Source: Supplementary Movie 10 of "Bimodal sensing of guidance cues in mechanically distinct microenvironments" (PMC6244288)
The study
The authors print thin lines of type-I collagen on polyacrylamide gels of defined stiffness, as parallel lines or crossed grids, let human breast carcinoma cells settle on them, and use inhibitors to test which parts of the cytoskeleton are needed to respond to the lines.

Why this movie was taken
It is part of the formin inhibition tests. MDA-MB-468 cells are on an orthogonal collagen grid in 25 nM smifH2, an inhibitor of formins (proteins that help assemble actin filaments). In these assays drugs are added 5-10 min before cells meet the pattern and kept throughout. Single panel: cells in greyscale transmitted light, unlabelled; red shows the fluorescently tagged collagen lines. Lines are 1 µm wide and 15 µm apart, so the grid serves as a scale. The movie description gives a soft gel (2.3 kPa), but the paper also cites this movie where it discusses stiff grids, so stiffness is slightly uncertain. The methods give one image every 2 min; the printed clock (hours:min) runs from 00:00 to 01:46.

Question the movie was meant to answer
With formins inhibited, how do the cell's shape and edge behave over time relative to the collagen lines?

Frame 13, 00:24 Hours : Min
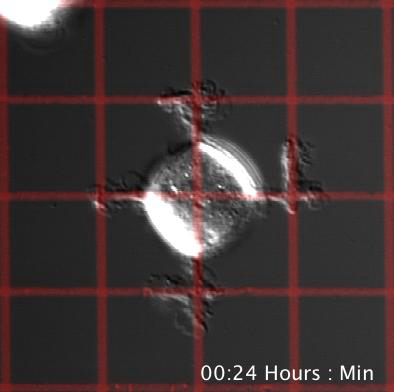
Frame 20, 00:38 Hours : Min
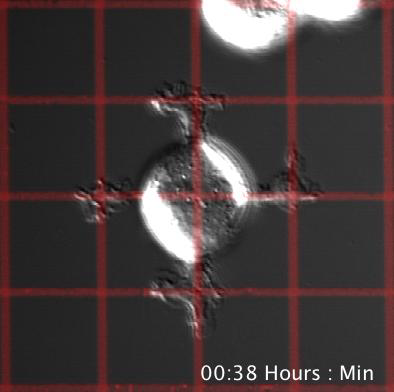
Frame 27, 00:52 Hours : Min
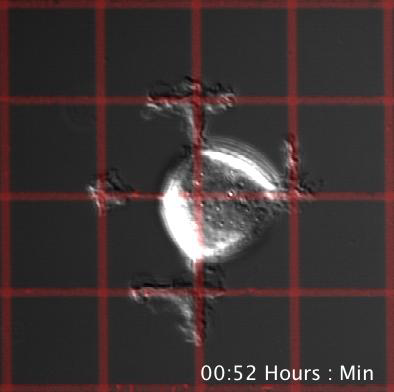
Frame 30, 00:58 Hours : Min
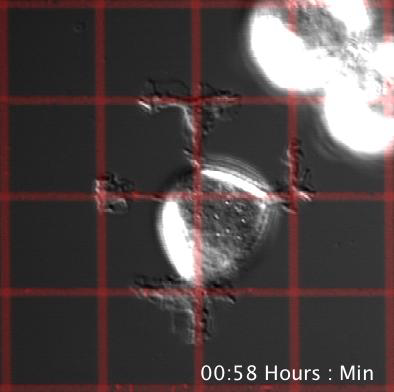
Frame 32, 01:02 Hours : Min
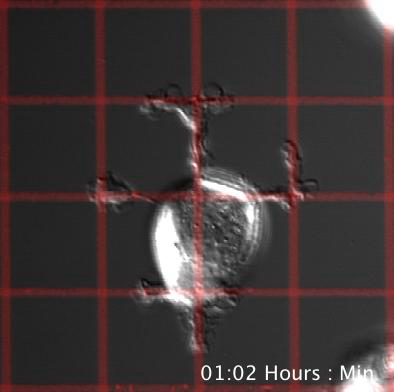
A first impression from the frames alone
The body alternates between two recurring positions, with possible slow periodicity. Seen: judged by eye against the 15 µm grid, the body centre on this axis does not wander evenly. It sits almost over its original collagen line at about 01:06-01:14 and again at 01:34-01:40. It sits about 3-4 µm toward the rebuilt arm at 00:48-00:58, 01:24-01:26 and 01:46. A smaller excursion toward that arm occurs around 00:14-00:18, and the body sits slightly to the other side of the line at 00:30-00:36. The first three turning points toward the arm are roughly 35 min apart, and the last begins sooner. The centred position recurs even after the opposite arm is only a strand, so that arm alone does not set it. Inference: this could be two-state switching, with load building on adhesions, partial slip, return and re-grip, rather than a random tug-of-war. Three to four cycles in one cell cannot establish a period.

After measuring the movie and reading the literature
Anchored cell body sways sideways, perhaps rhythmically
One formin-inhibited cancer cell, held by thin arms on a collagen grid, rocked a few micrometres sideways three times at roughly half-hour spacing, but it did not jump between two fixed positions and the rhythm is not statistically secure.

The rhythm is not secure and the two-position claim fails; what survives is a slow sway of one cell body.

With formins inhibited, this rounded breast carcinoma cell stays at a grid crossing, held by arms along the collagen lines. Segmentation, a circle fit and template correlation give the same horizontal trace: rightward maxima at 16, 54 and 86 min, minima at 38, 68 and 96 min, and a last rightward move cut off by the end. The range is about 4 µm; the grid shifts by less than 0.1 µm.

The body does not alternate between two places. Positions have one peak in three of three tracks, and both turning points creep rightward. Two visits that look alike are not: at 66 min the body lies almost 7 µm down the vertical line, at 96 min about 1 µm. Early on, horizontal and vertical motion are anticorrelated, so the trace is one projection of a diagonal sway.

The return at 34 min is suggestive. Against a persistent random walk it gives p=0.035 or 0.055 depending on the run; the left edge and the spectral test are null. The second smifH2 cell, in Movie 11, is quiet for 40 min, then sways with a 38 min lag, p about 0.09. Neither cell shows a return in y. None of three DMSO cells and one blebbistatin cell is significant, but they differ in stiffness or shape, and two further controls could not be tracked. Drug dependence is therefore untested.

I infer a noisy multi-arm tug-of-war whose balance shifts as arms are lost, possibly weakly oscillatory. Load, slip and re-grip were not imaged, and no arm measure gave a clean driver.

The paper reports kindred behaviour: 'tidal' protrusion cycles on grids and a two-way arrow on a blebbistatin-treated body. Its smifH2 figures are fixed cells, with diffuse paxillin. The nearest opened work is seesawing arms in branched cells on networks; cytoplasts that reverse about every 36 min and oscillating glioma cells are relatives. SMIFH2 can also inhibit myosin 2 (abstract).

This is a small new case of a known kind: one cell, one weaker companion. The decisive test is longer tracking of many smifH2 and DMSO cells on soft grids, asking whether a 35 min period survives and whether opposite arms act in antiphase.

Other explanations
1. Genuine noisy oscillator of about 35 min, e.g. mutually inhibiting arms (about 0.22). For: 34 min return in 1 cell, 38 min in a second, complex-root fits in 2 of 3 tracks. Against: persistent-walk p=0.055 and 0.096 in one common test, only in x and not y in both cells, left-edge and spectral tests null, Movie 11 quiet for 40 min, no antiphase arm activity measured.
2. Reader's two-state load-slip-return switching (about 0.05). For: some fast steps (circle velocity kurtosis 2.6). Against: no bimodality, turning points creep, kurtosis 0.2-0.6 in other tracks; slip and re-grip not imaged.
3. Stage drift, focus or halo change (about 0.03). For: SE rim poorly segmented, halo changes, grid may be a static overlay. Against: grid within 0.5 px, arms stay on their lines in the kymograph, texture and edge agree.
4. Shared instrument or thermal cycle (about 0.02). Against: Movie 11 background sd 0.02 px, though red-grid bleed may contribute.

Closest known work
Nearest opened: PMC12757058 (passages): branched macrophages and HUVECs on hexagonal networks, seesaw oscillations of competing arms and stick-slip. Same multi-arm competition; differs in cells, migration and no formin inhibitor. It cites Ron et al., Nat Phys 2024 (single junctions), not opened. What is left as new: a non-migrating smifH2 cell's body sway of 2-4 µm, measured in 1 cell with a weaker like in 1 more.
PMC9395190 (passages): cytoplasts move back and forth, mean run between turning points 36.0±2.4 min; whole non-migrating cells about 5-11 min cycles. Same kind; that 36 min is a half-cycle measure, ours a full cycle.
PMC3972233 (passages): glioma nuclei or whole cells oscillate on lines, scored at 25 µm or more; blebbistatin slows U87. Much larger motion.
PMC11062138 (passages): review of MDA-MB-231 on lanes, spread-oscillatory states, stick-slip models; ends oscillate, lanes not grids.
PMC8121067 (abstract only): SMIFH2 also inhibits myosin 2, NM2A at higher concentration.
PMC12392504 (abstract only): MDA-MB-231 limit-cycle hopping between two squares.

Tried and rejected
Two positions: null in 3 of 3 tracks. Spectral peak: null in 3 of 3. Left-edge return peak: null. y axis in both smifH2 cells: null. Common persistent-walk test: 0.055 and 0.096; Fisher's combination would be about 0.03 before, and not significant after, allowing for choosing x over y (my arithmetic). Arm driver: none consistent. Background registration failed its control. A check crashed and was redone in a check. First control track of the Movie 3 bottom cell failed, redone; Movie 12 and Movie 1 tracks unusable. Not testable here: drug dependence (no untreated soft-grid movie), force, adhesion. Not done: period in Suppl. Fig. 7, Movie 6.

